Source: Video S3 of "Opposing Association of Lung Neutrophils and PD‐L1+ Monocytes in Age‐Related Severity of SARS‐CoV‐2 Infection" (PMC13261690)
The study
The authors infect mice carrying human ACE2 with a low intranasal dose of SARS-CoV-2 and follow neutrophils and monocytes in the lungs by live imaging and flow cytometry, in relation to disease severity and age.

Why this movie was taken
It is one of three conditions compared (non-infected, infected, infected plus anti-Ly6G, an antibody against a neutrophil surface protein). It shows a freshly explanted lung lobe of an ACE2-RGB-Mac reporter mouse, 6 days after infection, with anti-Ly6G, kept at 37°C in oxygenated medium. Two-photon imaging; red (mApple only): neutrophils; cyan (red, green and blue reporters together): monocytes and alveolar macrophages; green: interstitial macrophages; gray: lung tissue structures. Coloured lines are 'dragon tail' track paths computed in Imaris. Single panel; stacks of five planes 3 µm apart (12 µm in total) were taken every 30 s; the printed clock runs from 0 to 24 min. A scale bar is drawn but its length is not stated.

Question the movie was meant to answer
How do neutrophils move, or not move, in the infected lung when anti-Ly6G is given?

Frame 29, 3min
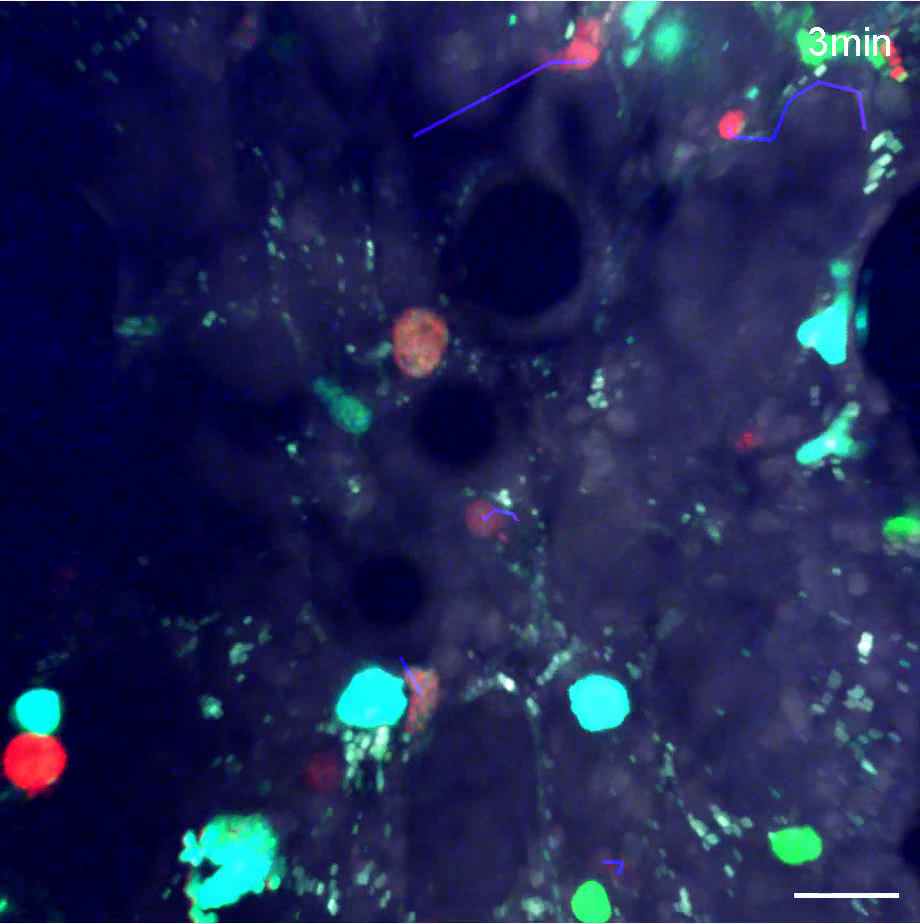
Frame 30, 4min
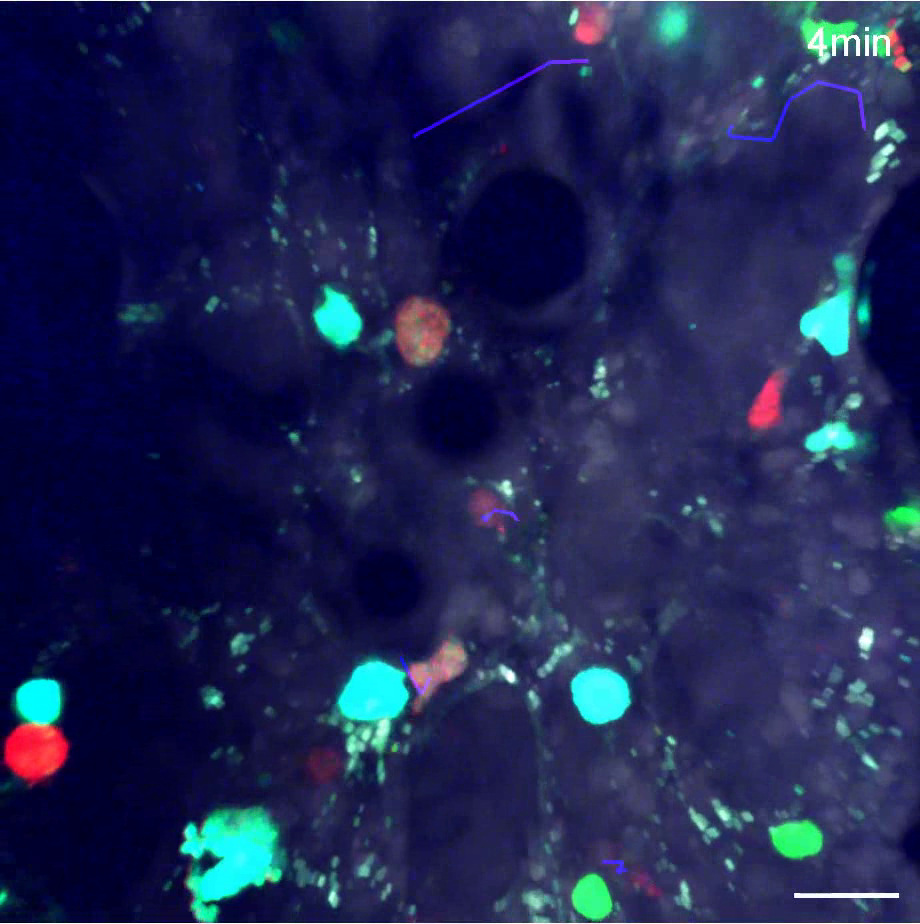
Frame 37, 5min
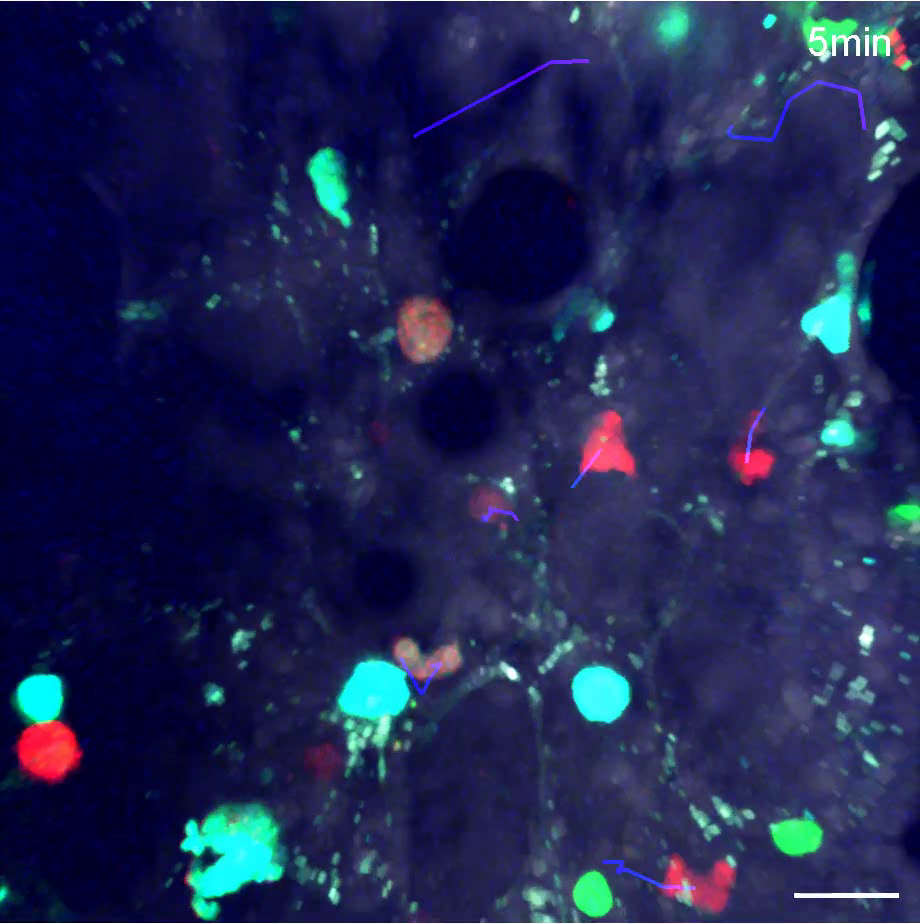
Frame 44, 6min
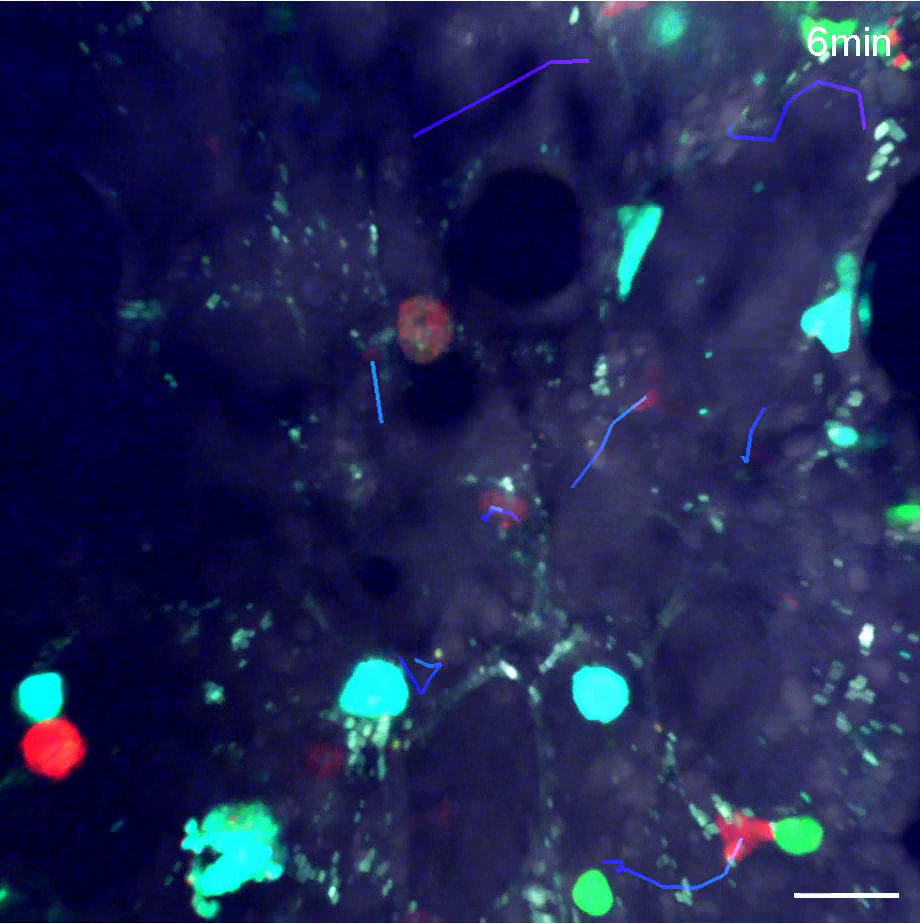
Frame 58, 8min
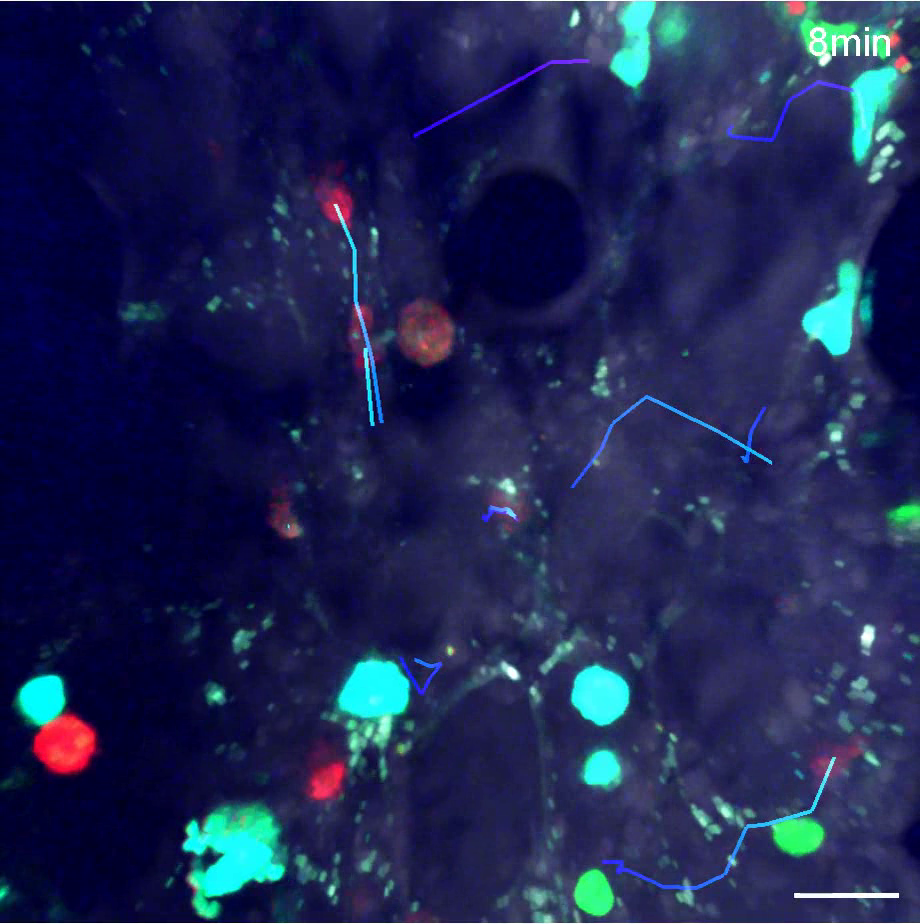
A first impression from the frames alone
A probable monocyte took the left-hand passage before the three neutrophils did. Seen: between about 3 and 5 min a triple-reporter cell moves along the line left of the mottled mixed-signal cell. By eye its positions lie within about half a neutrophil width of the path then used by three mApple-only cells (about 6-8, 8-10 and 13-14.5 min), all in the same direction. At about 20-21.5 min a mixed-signal cell also moves along the far part of this path. The notes treated the first monocyte and the neutrophil route separately. Established: leukocytes can be channelled by capillaries, and in many lesions neutrophils arrive before monocytes. Inference: the passage is either simply a shared vessel or gap, or an early monocyte opened or marked it. The order is suggestive only, because traffic before 0 min is unknown.

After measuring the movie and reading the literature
A monocyte and three neutrophils share one passage
In one field of an infected, anti-Ly6G-treated lung lobe, one probable monocyte and then three neutrophils moved through the same stretch of tissue, but a second route carried two such monocytes and no neutrophils, so a shared channel fits better than monocytes opening a way.

What is seen: one probable monocyte and then three neutrophils use the same stretch of tissue in one field. What is untested: why. No endothelium is labelled, 12 µm of depth is projected, and there is no recording before 0 min or without monocytes.

The co-location holds for 4 of 4 cells. The file repeats 50 true time points. A cyan-displayed cell comes into view at the lower end at 3 min and moves up at 19-30 µm/min; mApple-only cells follow at about 5, 7.5 and 13 min in the same direction. Their entry points lie 0.9-4.6 µm apart. The monocyte's positions average 2.5 µm from the nearest neutrophil path, closer than random placements of its track (p=0.0005) or sideways shifts (p=0.013). The scale assumes the 20 µm bar of Fig. 3C.

Measurements against the first reading: the sharing is tight only over the lower 20-25 µm, and paths then fan out by up to 24 µm. The mixed cell at 20-21.5 min does not travel the corridor. Another mixed cell was at the upper exit before the monocyte. The first neutrophil is at the entrance while the monocyte is still inside.

Does monocyte passage bring neutrophils? On 1 of 2 routes. To the right of the large dark space, two cyan cells pass about 4.5 min apart along nearly the same line, spreading side arms at the same place, yet 0 neutrophils enter that shaft in 24 min; the same detector readily finds those on the left (51 px or less against 800-3262 px). In non-infected Video S1 a neutrophil goes first and a cyan cell follows over about 50 px before turning aside, although a mixed cell had been at the top of that path earlier. No clear case was seen in Video S2. One monocyte would lead three neutrophils by chance one time in four.

The best-supported explanation, inferred, is a pre-existing channel used by whichever leukocytes come by. It agrees with the paper's fixed vessels holding both cell types and with over 80% vascular labelling (Fig. 2), with monocytes patrolling vessels of explanted lungs (PMC4521583), and with either order of arrival being known (PMC5742122). The source draws these neutrophil tracks in Fig. 3C but excluded RGB+ cells from motility analysis, so the shared use is unreported. It is an ordinary event of low interest.

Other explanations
1) The monocyte opens or marks the passage (5%). For: no red cell at 0-5 min, then three within 10 min; 1 of 2 routes. Against: the other route, two monocytes and 0 neutrophils; reversed order in Video S1; N1 at the entrance before the monocyte has left; one monocyte only.
2) Different depths, overlapping only in projection (7%). For: projected stack, diverging upper parts. Against: the same entry point, where all four start small and enlarge.
3) Passive drift with residual fluid or suction pressure (3% as the whole account, possibly a contributor). For: both routes run upward. Against: shape changes and side arms, N1's pauses, a neutrophil at upper right moving sideways and down.
4) Drift or display artefact: excluded for the co-location; movement over 60 µm against a few µm of drift.

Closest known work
Nearest opened: PMC4521583 (passages): live explanted mouse lungs with ECFP/EGFP reporters; fast monocytes (10 ± 4.6 µm/min) patrol inside large vessels. Same: monocytes move through vessels of an explanted lung. Left as new: only that one monocyte and three neutrophils used one stretch in succession in an infected, anti-Ly6G-treated lung.
PMC13261690 (source, passages and figures): same field and neutrophil tracks; no monocyte tracking; Fig. 2 shows both types in the same vessels in fixed tissue.
PMC5742122 (review, passages): patrolling monocytes can start a local neutrophil response, while with TLR3/TLR4 agonists neutrophils come first; lung patrolling 10.2 µm/min. No shared path cell by cell in the passages read.
PMC13419584 (passages): neutrophils deform in lung capillaries; no shared route with monocytes in the passages read.
PMC11971313 (passages): skin monocytes supply TNF-α/CXCL2 that helps neutrophil transmigration.
Not opened, search openings only: PMC8026186 (non-classical monocytes start neutrophil recruitment in lung grafts); PMC6456621 and PMC8437435 (preferred exit sites).

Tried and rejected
Two drift estimates were rejected, biased by overlay lines or a badly placed box, and replaced. Automatic colour classes were unreliable where track lines remained; box-limited segmentation on median-filtered frames was used, with time points and boxes chosen by hand, so two centroids (N1 tp14, N3 tp29) may be off by a few µm. The randomisation uses seven points of one cell and tests co-location, not guidance. The late mixed cell as a further user of the path was rejected. Neutrophil reuse of an upper right route was looked at by eye and is not counted.

